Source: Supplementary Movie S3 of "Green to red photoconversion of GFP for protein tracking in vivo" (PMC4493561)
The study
The authors irradiate small regions of GFP-expressing plant, Drosophila and rat cells with a 405 nm laser on a confocal microscope and record green and red fluorescence, to test what this light does to ordinary GFP and whether that is useful for studying protein dynamics.

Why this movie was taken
It is the test in Nicotiana benthamiana leaf epidermal cells transiently expressing EGFP targeted to the endoplasmic reticulum (ER), after Agrobacterium infiltration. White circle: region irradiated with 405 nm at 60% laser power, 100 iterations, repeated every 30 s. Top left: red channel (about 580-640 nm). Top right: green channel (EGFP, 505-530 nm). Bottom left: merge. Bottom right: empty. The printed clock runs from 0 to 339 s over 56 frames. Scale bar 20 µm. Identification rests on the caption and file order; a sister movie shows cytosolic EGFP in the same tissue, and no label in the frames names the construct.

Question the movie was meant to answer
How do the green and red signals change over time, inside the irradiated circle and elsewhere in the cells?

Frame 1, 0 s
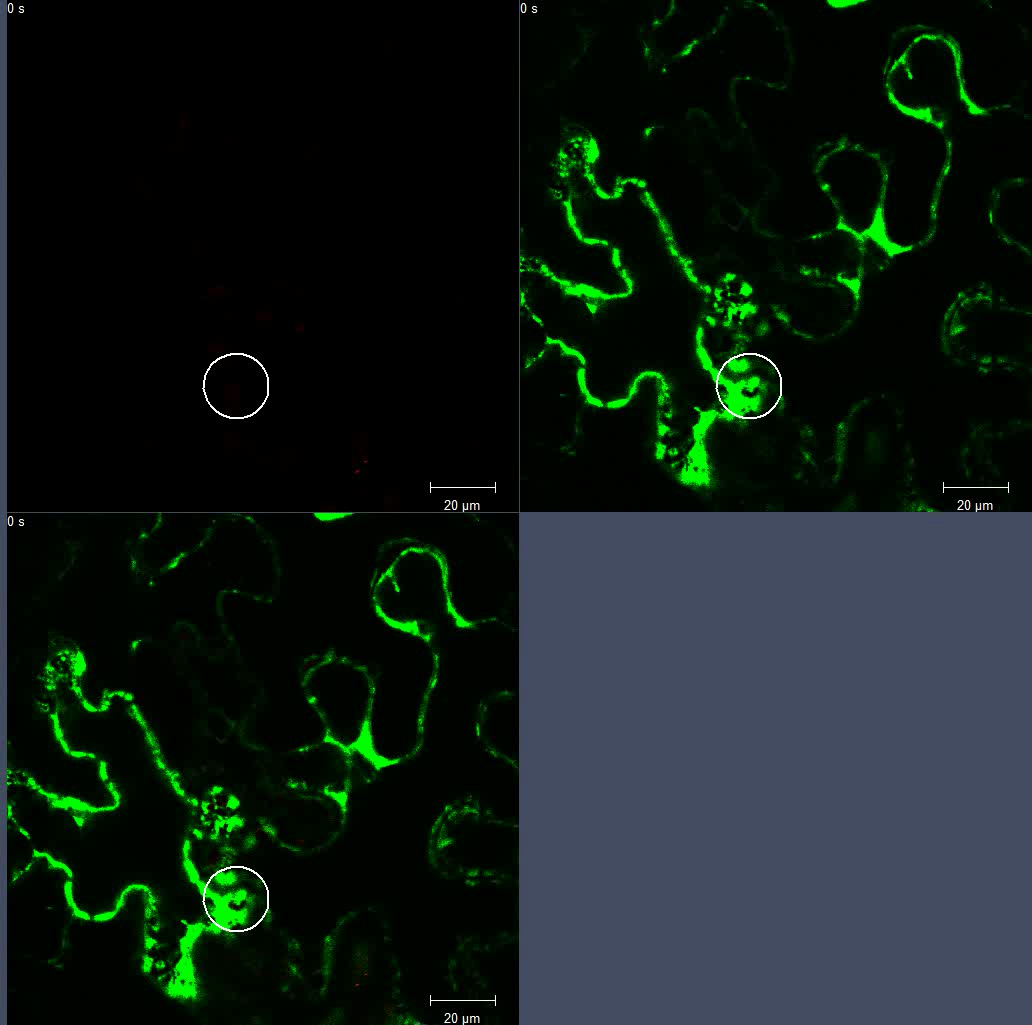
Leaf epidermal pavement cells interlock like jigsaw pieces, and a large central vacuole presses the cytoplasm of each into a thin layer against the wall. In this layer lies the ER, a network of tubules and sheets with a continuous lumen. EGFP targeted there, as the caption indicates, can normally spread by diffusion and as actin-myosin streaming remodels the network.

Here the EGFP signal traces thin, wavy, beaded cell margins around dark interiors, most likely vacuoles. It widens into mottled patches, probably where the optical section grazes the cortical cytoplasm or passes through thicker cytoplasm. This fits ER, although cytosolic EGFP would also line the margins, so the pattern alone does not prove the location. Neighbouring cells differ greatly in brightness, as expected when transient expression delivers different doses of the gene.

The circle covers one strongly expressing patch that appears to continue into bright cytoplasm beside it. Red emission is almost absent, even where EGFP is brightest, so green emission hardly bleeds through; the few faint specks could be autofluorescence. The 405 nm light will test whether EGFP merely bleaches or also becomes a red-emitting form, and whether any altered protein leaves the circle while unaltered EGFP enters. The brightest areas look saturated, which could hide small early losses.

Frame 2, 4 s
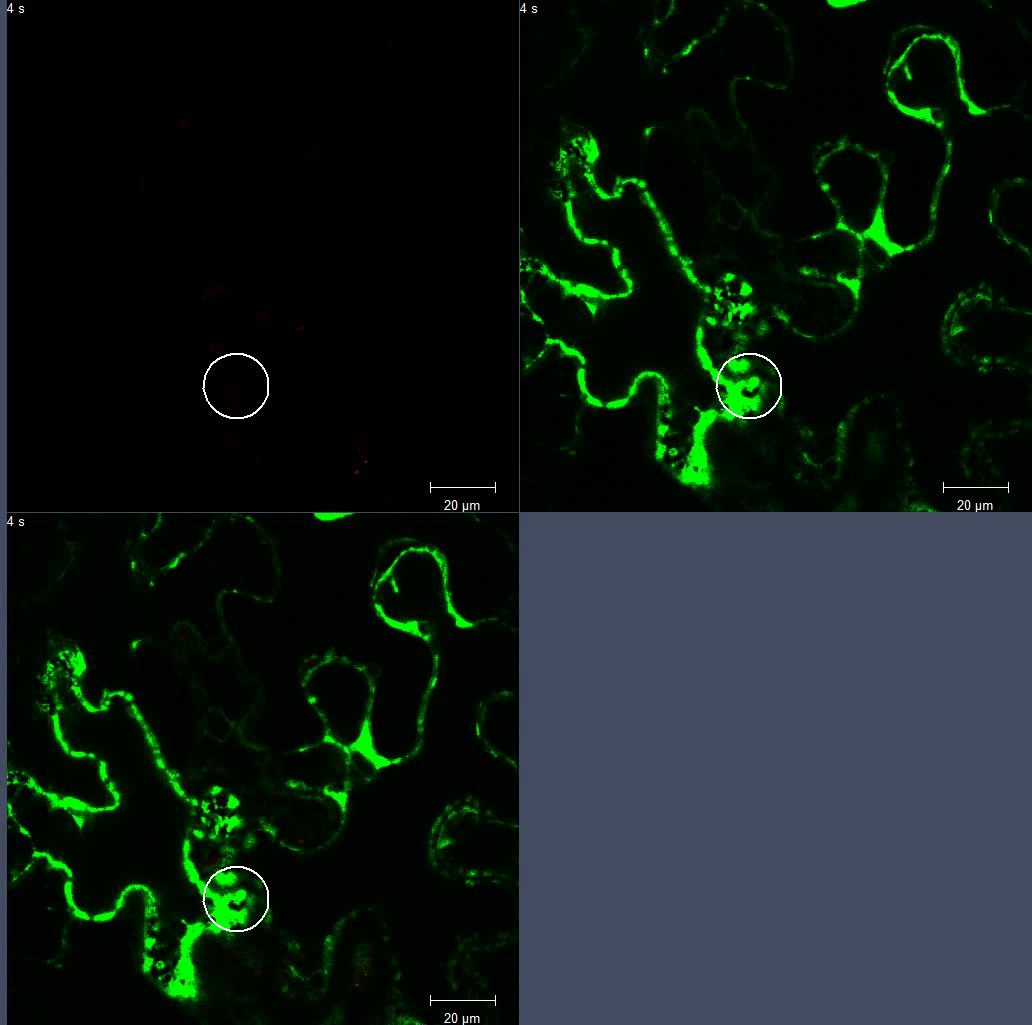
The cells are still at baseline. Inside the circle the EGFP patch keeps its brightness and outline, and no red emission has risen there, so nothing yet shows that the 405 nm light has acted. The first irradiation probably comes later, although saturation could still mask a slight loss of EGFP.

The cytoplasm is already moving, however. In the mottled patch at the far upper end of the strongly expressing margin, and in the thick cytoplasm below the circle, small EGFP-bright strands and dark gaps have rearranged within 4 s, while the cell outlines stay put. This is probably actin-myosin streaming reshaping the ER and carrying organelles past it, though a slight focus shift could contribute. Such movement could later help exchange EGFP across the circle's edge.

The faint red specks recur in nearly the same places, several of them in gaps between EGFP-bright structures, which favours autofluorescence, perhaps from plastids, over EGFP bleed-through.

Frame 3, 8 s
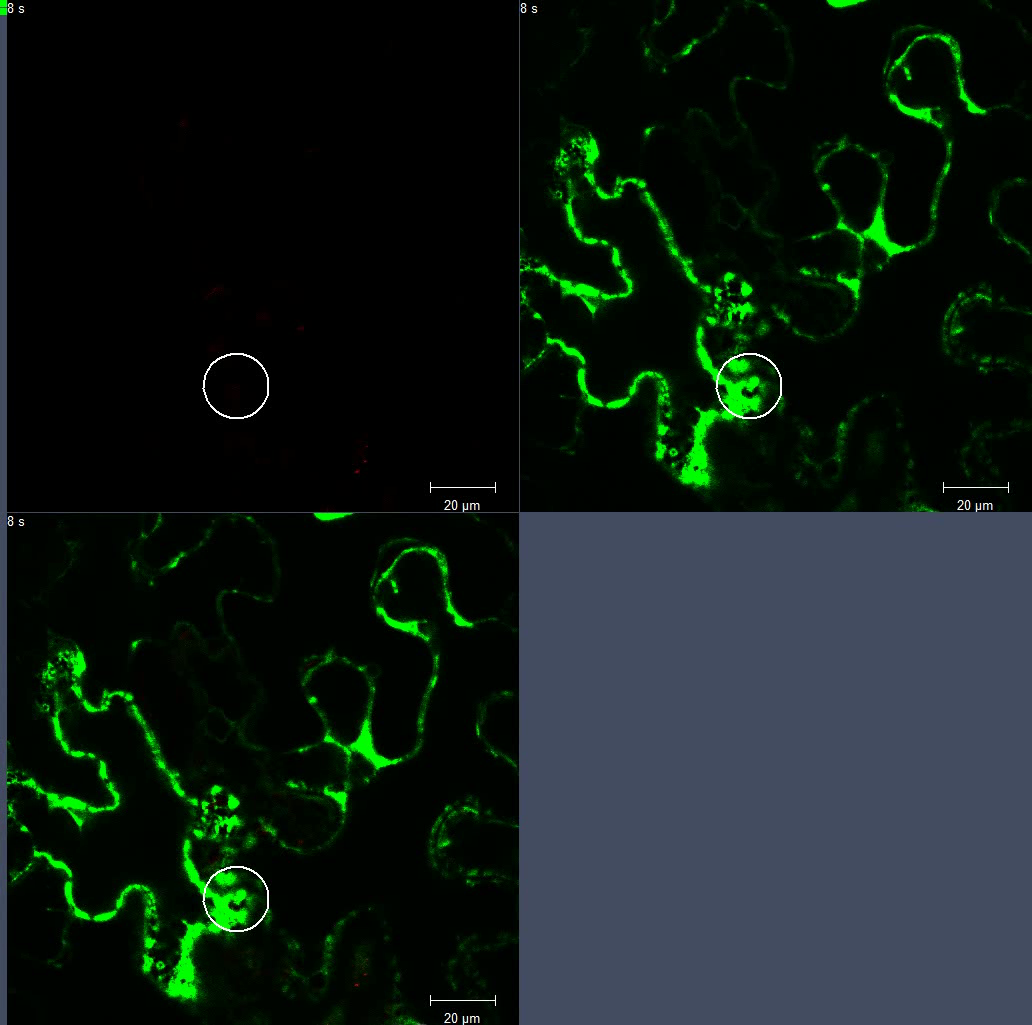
The cells remain at baseline: EGFP in the circle is as bright as before and no red emission has risen with it, so there is still no sign of a 405 nm effect. Three similar frames give a reasonably steady reference for any later step, although saturation still limits what the green signal can reveal.

The cytoplasm keeps rearranging between fixed cell margins. In the mottled patch at the upper end of the bright margin, the fine strands and gaps have changed again within 4 s. Not everything there moves: a small EGFP-bright ring at its lower edge, about 2 µm across, has kept its place since the start. It is probably ER or cytoplasm around an unlabelled organelle that is held still while material streams past. Inside the circle, the dark gap within the patch has changed shape only slightly, so the bulk of this cytoplasm also stays in place over 4 s. That does not measure EGFP mobility, because molecules can exchange by diffusion without altering a steady pattern.

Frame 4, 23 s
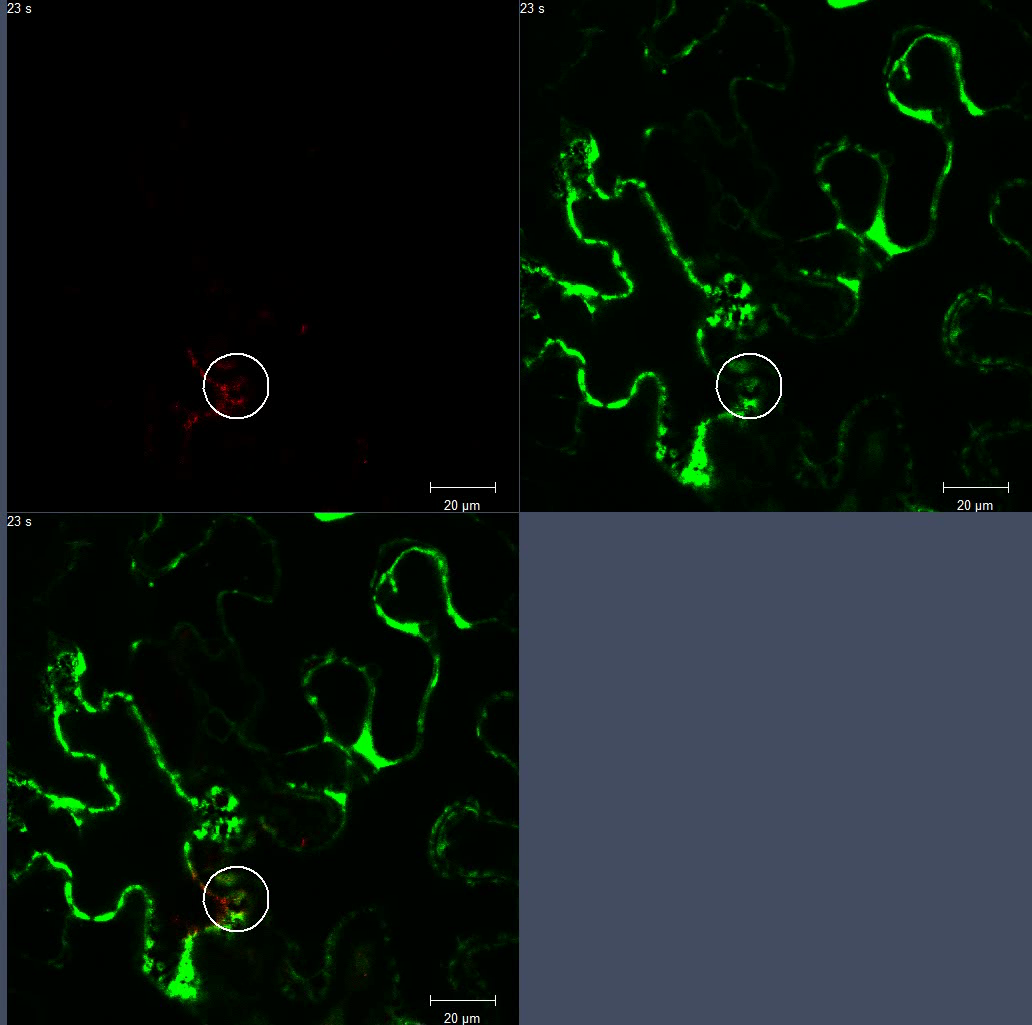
The first 405 nm irradiation has evidently acted: EGFP in the circle has lost about three quarters of its green emission, and a red-emitting form has appeared in the same cytoplasm. The clock jumps 15 s here, so the pulse itself falls between frames. Red now traces fine strands where EGFP was brightest, mainly on the side where green loss is deepest, which favours EGFP photoconversion alongside bleaching over simple bleaching. Light-induced autofluorescence remains possible without a non-expressing control.

The change also crosses the circle's edge. The adjoining margin above and the neck of cytoplasm below have both lost green and gained red threads and specks, up to roughly 10 µm away. Weakly labelled margins on the circle's other side, 25 to 35 µm from its centre, have lost a third to a half of their green without clear red. Altered EGFP may have moved through connected ER by diffusion and streaming, but stray 405 nm light probably contributes.

Even distant cells have dimmed by about a sixth, without red. They cannot have exchanged protein with the circle so evenly, so this is either EGFP put briefly into a dark state or a change in the microscope.

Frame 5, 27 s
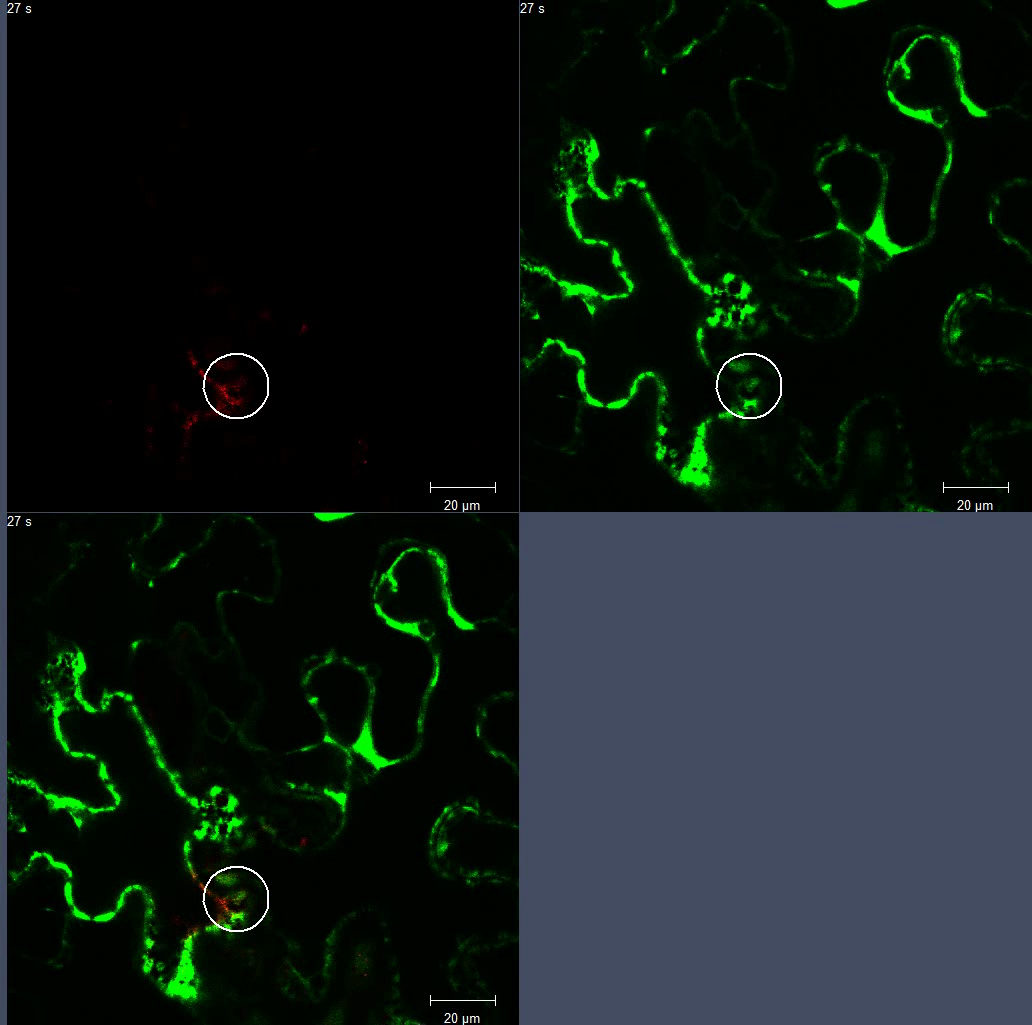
The red-emitting form persists without further irradiation. Over these 4 s its strands in the circle shift slightly and link into a more continuous line with the adjoining margin above, but overall red emission is about the same. A product that lasts for seconds fits a stable, altered EGFP better than a very brief light-induced state.

Green EGFP brightens slightly across the whole field, distant neighbouring cells included, so part of the dimming that came with the dose is reversible. Other work describes reversible dark states of GFP that recover over seconds (PMC4169462), although a recovering laser or focus would look alike. The circle gains no more than the rest of the field, and its depleted side and the adjoining margin stay dim. Net exchange with the bright cytoplasm on either side therefore looks slow on this scale. That leaves more room for stray 405 nm light in the change past the circle's edge, although an early fast phase could have been missed in the 15 s gap.

Streaming continues elsewhere: the mottled patch at the margin's far upper end has rearranged again, so the cytoplasm there remains active.

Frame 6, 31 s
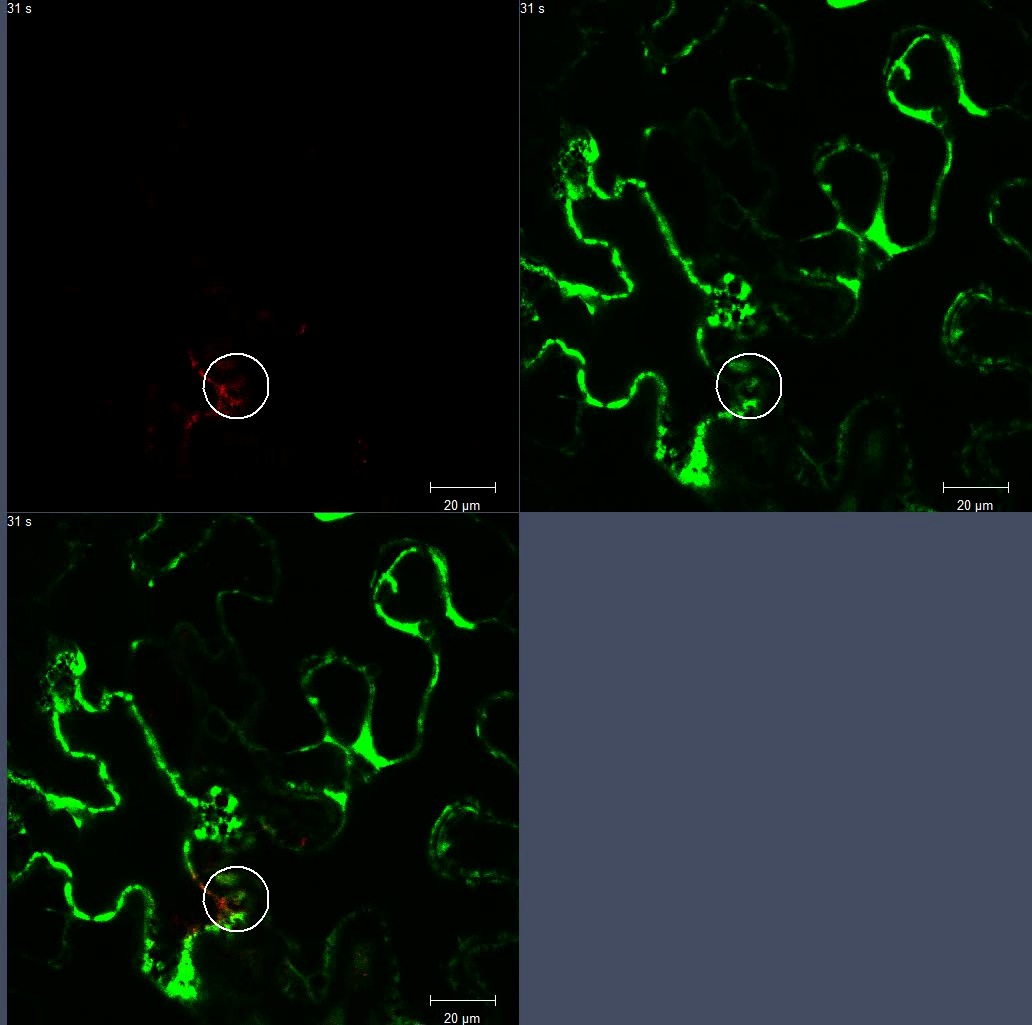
The red-emitting form remains in the irradiated cytoplasm, at about the same overall level as when it first appeared 8 s earlier, so the altered EGFP is neither decaying nor washing out quickly. Its strands have bunched slightly toward the centre of the red patch, yet they stay joined to the adjoining margin above. The lack of a clear advance along that margin, or down into the bright neck of cytoplasm, suggests that the altered protein is being rearranged locally, probably by ER remodelling, more than exported.

Green EGFP has not visibly recovered in the depleted cytoplasm either, although bright cytoplasm lies only a few micrometres away. Other work finds that soluble proteins in a continuous ER lumen usually exchange within seconds to tens of seconds. Slow refilling here could mean narrow or indirect connections, or an influx too small to see at this display setting. The mottled patch at the far upper end of the margin keeps reshaping, so streaming there has not stopped.

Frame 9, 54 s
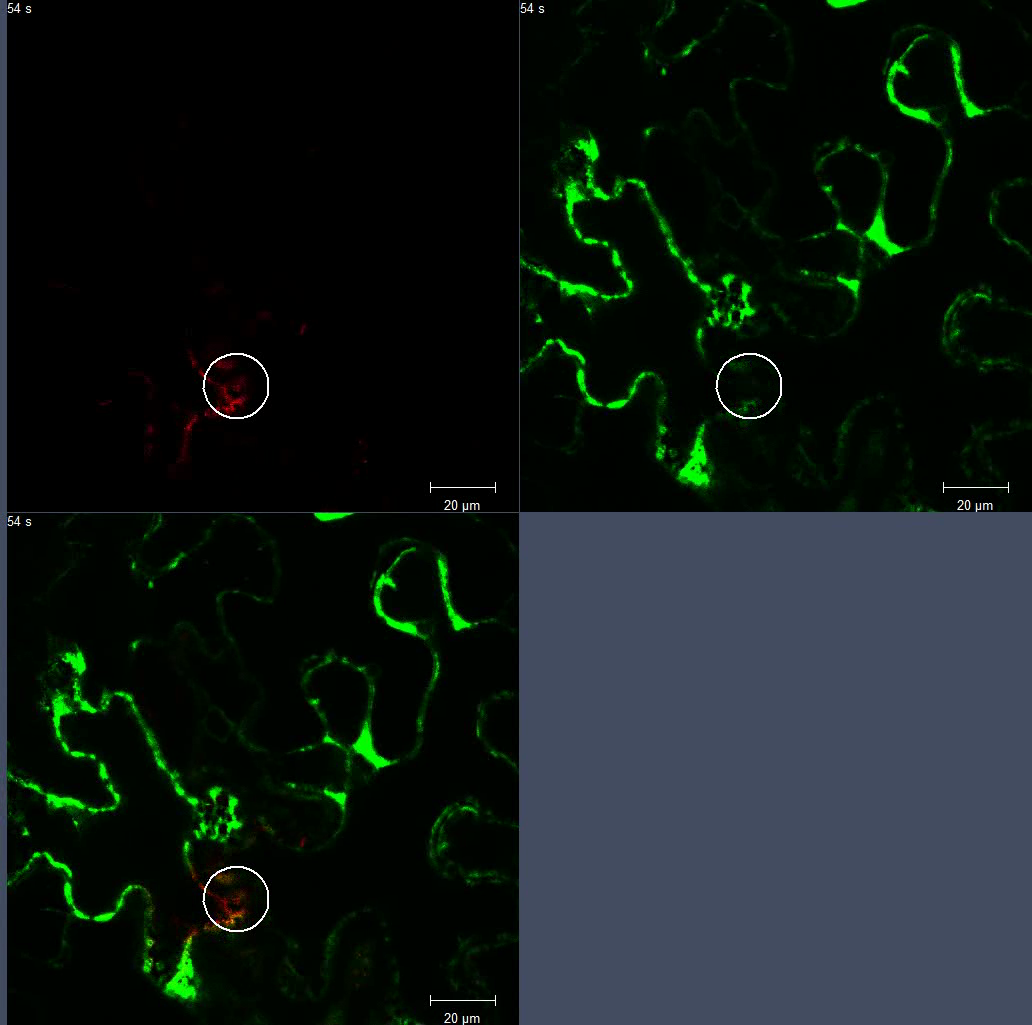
A second dose of 405 nm light has evidently removed most of the green EGFP that survived the first. The patches in the circle only brightened slightly until 39 s, no more than the rest of the field, then nearly vanished across the next gap in the clock. Red emission now also fills the lower part of the circle, where a surviving patch stood; the little green left there overlaps it. That a second dose produces red where EGFP still remained again favours photoconversion with bleaching, although the two losses cannot be separated.

The change also reaches further. The neck below the circle has lost green and gained a longer red thread toward the thick cytoplasm, the faint red along the margin beside it has about doubled, and a new speck marks the lower wavy margin roughly 30 µm beyond the circle's edge. Some altered EGFP may have travelled this far through connected ER, though stray light could still contribute.

All other cells have dimmed again by about a sixth, as at the first dose, after partly recovering in between. Dimming locked to each dose is not simple imaging bleaching; the cause, dark-state EGFP or the instrument, stays open.

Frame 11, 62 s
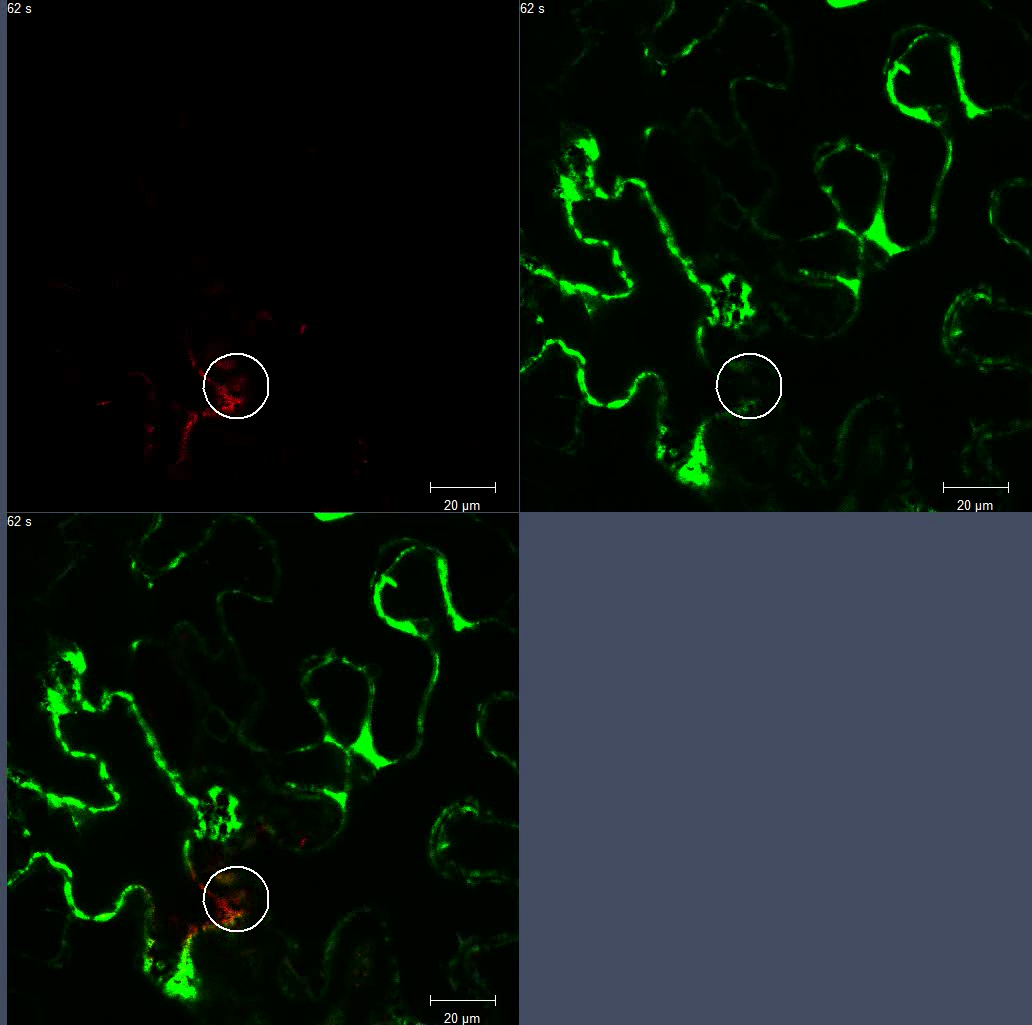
The irradiated cytoplasm is leaking altered EGFP outward between doses. Over these 8 s, with no 405 nm dose, red inside the circle stays about level while red in the surrounding cytoplasm gains about 15%. The thread in the neck below strengthens by over a third, and the speck on the lower wavy margin, about 30 µm beyond the circle's edge, brightens clearly. Stray light cannot add red while no dose is given, so movement along the ER is the simplest explanation; strands shifting in and out of the optical section could account for part of it. Inside the circle the branching strands blur into a more compact patch, which fits gentle remodelling of the same cytoplasm.

Green EGFP again fails to refill the circle beyond the slight brightening seen in every cell, although the bright meshwork above it and the thick cytoplasm below remain well stocked and the distant mottled patch keeps streaming. Red thus leaves while green does not visibly arrive. The amounts may simply differ: a small outflow shows against a dark background, while a small inflow of green may go unnoticed.

